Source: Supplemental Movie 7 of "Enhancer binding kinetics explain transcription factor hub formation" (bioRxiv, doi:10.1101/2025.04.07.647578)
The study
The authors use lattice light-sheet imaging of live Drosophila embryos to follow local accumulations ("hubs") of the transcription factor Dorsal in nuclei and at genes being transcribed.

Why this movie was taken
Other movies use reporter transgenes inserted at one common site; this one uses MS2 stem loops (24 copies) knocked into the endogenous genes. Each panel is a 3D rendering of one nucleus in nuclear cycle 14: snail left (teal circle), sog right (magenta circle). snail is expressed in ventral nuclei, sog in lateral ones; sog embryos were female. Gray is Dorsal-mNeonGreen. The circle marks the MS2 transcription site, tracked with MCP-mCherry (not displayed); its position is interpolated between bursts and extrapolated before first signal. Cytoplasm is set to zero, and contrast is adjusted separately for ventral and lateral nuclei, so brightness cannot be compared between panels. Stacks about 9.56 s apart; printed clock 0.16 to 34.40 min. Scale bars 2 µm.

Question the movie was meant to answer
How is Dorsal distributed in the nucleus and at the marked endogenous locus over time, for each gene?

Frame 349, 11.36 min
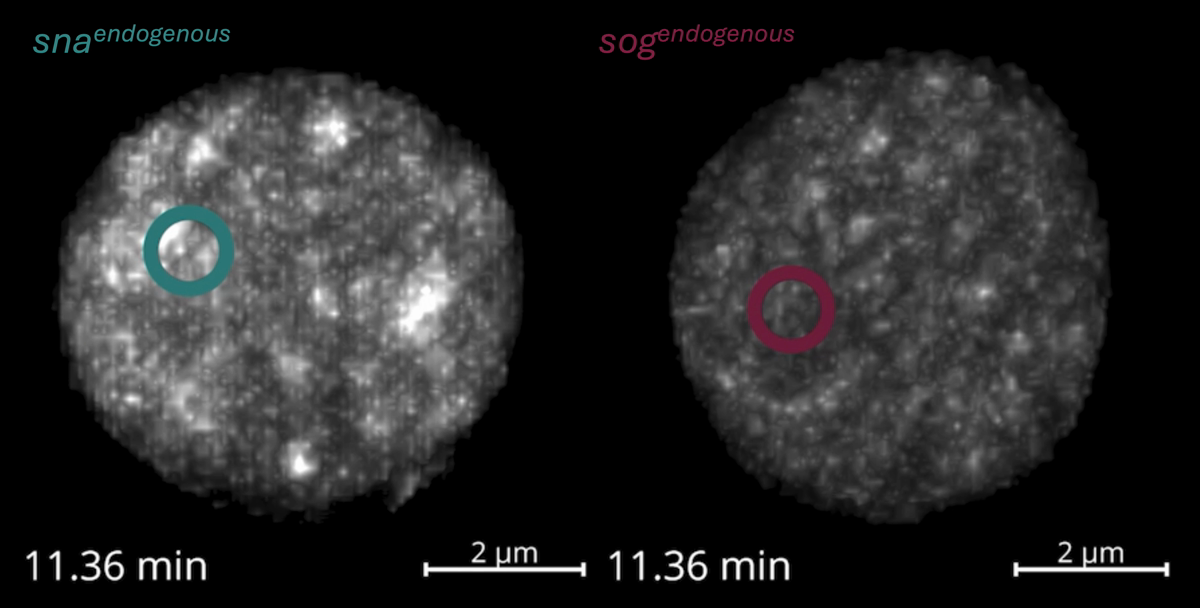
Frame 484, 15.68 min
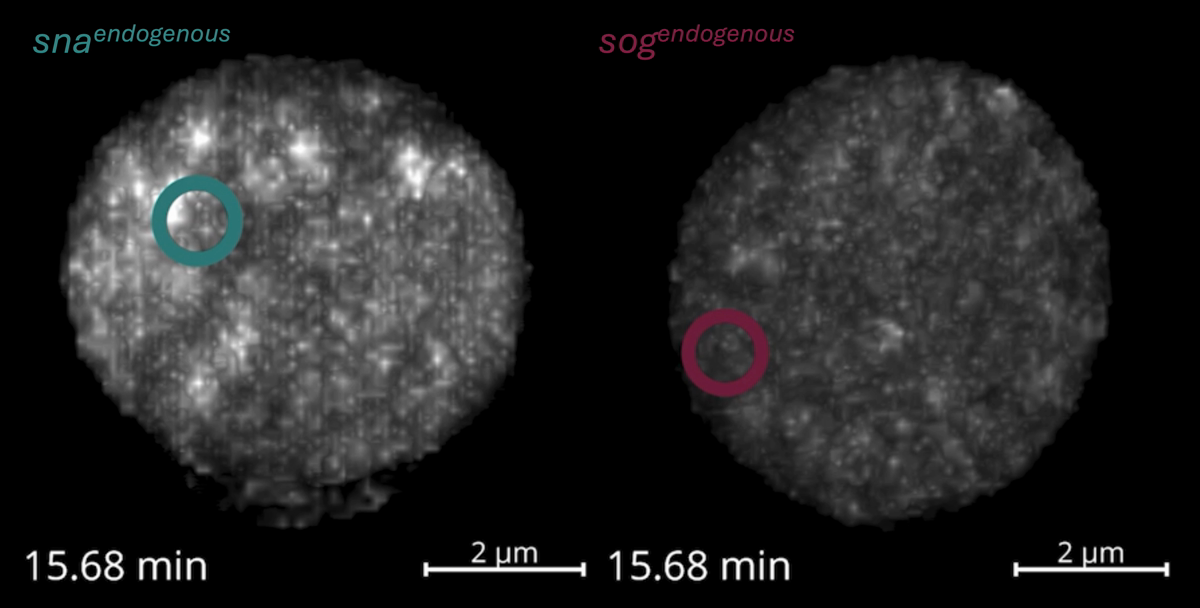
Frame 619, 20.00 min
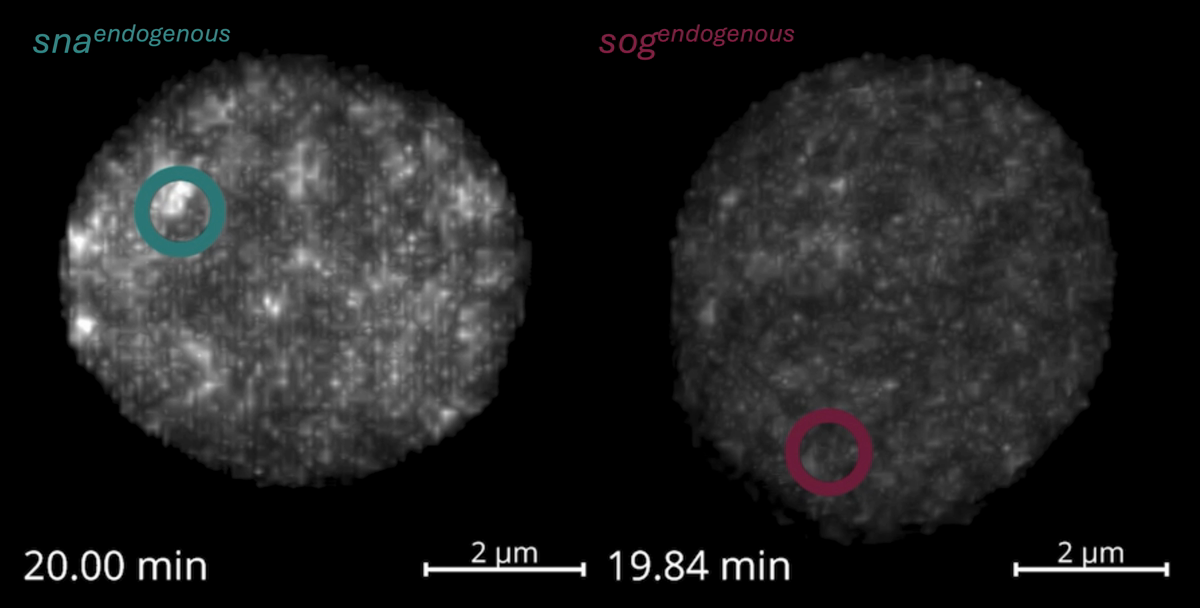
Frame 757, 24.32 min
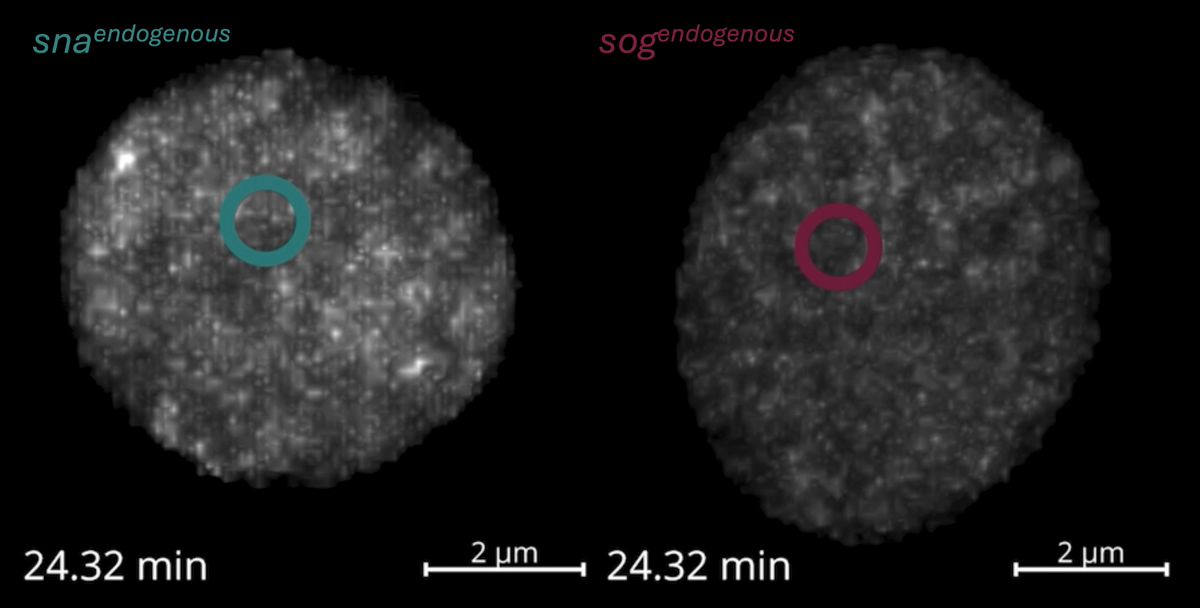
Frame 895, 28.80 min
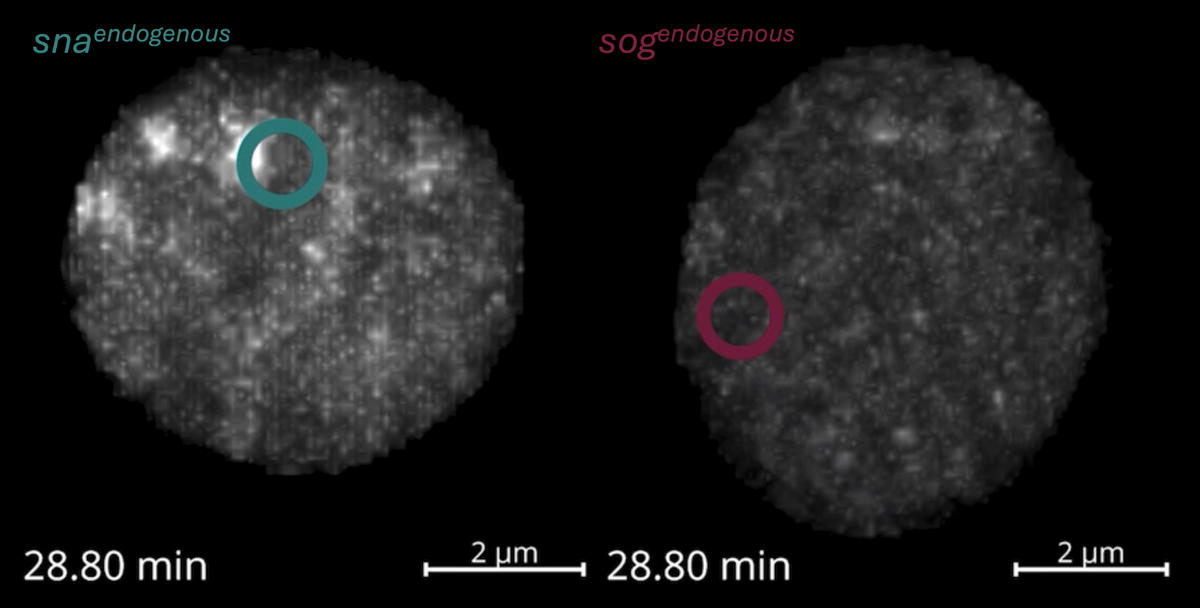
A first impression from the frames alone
A companion Dorsal accumulation starts about 1 µm from snail and ends nearly 3 µm away, outlasting the hub at snail. Seen: a dense accumulation stands on the margin side of snail at 10.88, 14.88 and 16.80 min (about 0.8-1.1 µm away), at 18.72 and 20.64 (about 1.2-1.3 µm), at 21.76 and 24.64 (about 2 µm) and at 33.12 (nearly 3 µm). It stays visible, sometimes as the brightest structure in the nucleus, after enrichment at snail weakens. Whether it is one structure throughout is inference, since it reshapes and has gaps. Possible identities: the homologous snail copy, another Dorsal target, or a chromatin region that snail left. The notes treat the late edge accumulation but not its earlier closeness to snail or the growing separation.

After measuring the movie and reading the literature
Bright Dorsal cluster stays while snail marker moves
In one fly nucleus a bright cluster of the protein Dorsal stays at the nuclear edge for many minutes, and its growing distance to the marked snail gene comes largely from the gene marker moving inward around minute 21, while what the cluster sits on remains unknown.

What cannot be tested comes first: the movie shows one endogenous-snail nucleus in projection, without the MS2 signal. Depth, the identity of the second cluster, and whether the circle still follows snail late on are all open.

Dorsal forms dense clusters in ventral nuclei. The first reader saw one at the edge that began near snail, drew away and outlived the cluster at snail. 

The edge cluster is real. After 20 minutes its two sectors hold a strong peak in 56-68% of stacks, against 0-20% elsewhere. The brightest site outside the circle returns to one 0.6 µm disc in 68% of stacks over ten minutes; scrambled positions reach 24% at most. From 16 to 21 minutes it is trackable as one structure (91%). Before that several edge clusters alternate (46%), and some were there before minute 10. Later it is patchy (68%).

The separation is partly a marker movement. Distances stay near 1 µm until about 20 minutes, then lie near 2 µm. A step of 0.61 µm plus slow drift fits better than either alone. During the step the circle moves inward by 1.2 µm in about a minute, its largest move after minute 5, while the cluster keeps its distance along that axis and slides 0.7 µm along the edge. A 15-degree turn of the nucleus may account for that slide. At 33.12 minutes the circle stands still, as a held position would; yet distances up to 2.99 µm also occur while it moves.

Enrichment at the circle weakens at the move, while the edge cluster briefly brightens. A genuine relocation of snail and a tracking error would both look like this; I put about one in five on the error.

Long-lived clusters away from the circle appear in 5 of 8 other ventral nuclei and 0 of 3 lateral ones, by a cut-off chosen afterwards; lateral nuclei are weaker, not empty. Their distances run from under 1 to 4.5 µm. The paper's hub density implies about 0.6 hubs within 1 µm of any point (Fig. 1G, a check, my arithmetic). So a neighbour near snail is ordinary, and no special partnership is shown.

The cluster may be any Dorsal target. The untagged maternal snail copy is possible, and unpaired homologues lie 2.2 ± 1.2 µm apart, but that distance is not specific. The source paper reports hubs in bulk and persistence at tagged genes, not this cluster.

Verdict: cluster confirmed, early history and departure only partly, identity untested. Deciding data: the MCP channel and depth for this nucleus, then two-colour snail alleles with Dorsal.

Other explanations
1. Untagged maternal snail copy (sub-case of the best explanation), about 0.2. For: MS2 comes only from the father; unpaired 38F homologues average 2.2 ± 1.2 µm. Against: no label; similar sites occur with reporters inserted elsewhere; that distance is not specific; paired loci were never seen to part in that study. 
2. Tracking error: after about 21.3 min the circle leaves snail and the margin site is, or absorbs, snail; about 0.2. For: exceptional circle move, simultaneous fall at the circle and rise of the companion to 2.59, motionless stretches. Against: two bright sites coexist before; circle enrichment is still 1.5-1.6 at 21.92-22.08 min. Needs the MCP channel; cannot be run. 
3. Unrelated margin clusters linked by eye: about 0.1 for 16-21 min, 0.5 for 10-16 min, 0.3 after 21 min. 
4. Nuclear turning: supported as a contribution. Maps before and after the step match best when turned 15 degrees (0.64 v 0.52 unturned; half of the nucleus away from the site 0.73 v 0.60), about 0.6 µm at the margin, like the companion's y shift. In-plane turning does not explain the circle's inward move; tilt could, untested. 
5. One-sided light or display scaling: <0.05 for the compact site; persistent sites lie on different sides in other nuclei.

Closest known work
Nearest: 10.1101/2025.04.07.647578, published as PMC13651869 (both opened): many Dorsal hubs per nucleus and persistent ones at MS2-tagged targets, including endogenous snail. Left as new: only that one off-locus margin site in one nucleus, and similar sites in 5 of 8 other ventral nuclei, stay put for about 10 min. 
PMC8294847 (opened): live distances of homologous loci, unpaired mean 2.2 µm, paired 0.4 µm; no transcription factor hubs. 
PMC9311490 (opened): endogenous snail alleles compete in nc14, explained by shared transcription hubs; no Dorsal imaging of both alleles. 
PMC6307861, PMC11042322 (abstracts only): Zelda and Bicoid hubs and their association with genes.

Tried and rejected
Pure steady drift: worse than step plus drift. My own earlier pure-step reading: also worse, so narrowed. My claim that the near-3 µm distance exists only to a frozen marker: wrong, 2.99 µm occurs with a moving circle. Random placement of the brightest site: rejected by scrambling. Start at 10.88 min: rejected. A companion near 1 µm as a general partner of snail: not supported. Complete absence in lateral nuclei: not shown, only weaker. S10 panels were not scrambled or tested for radius. Literature searches found nothing closer.

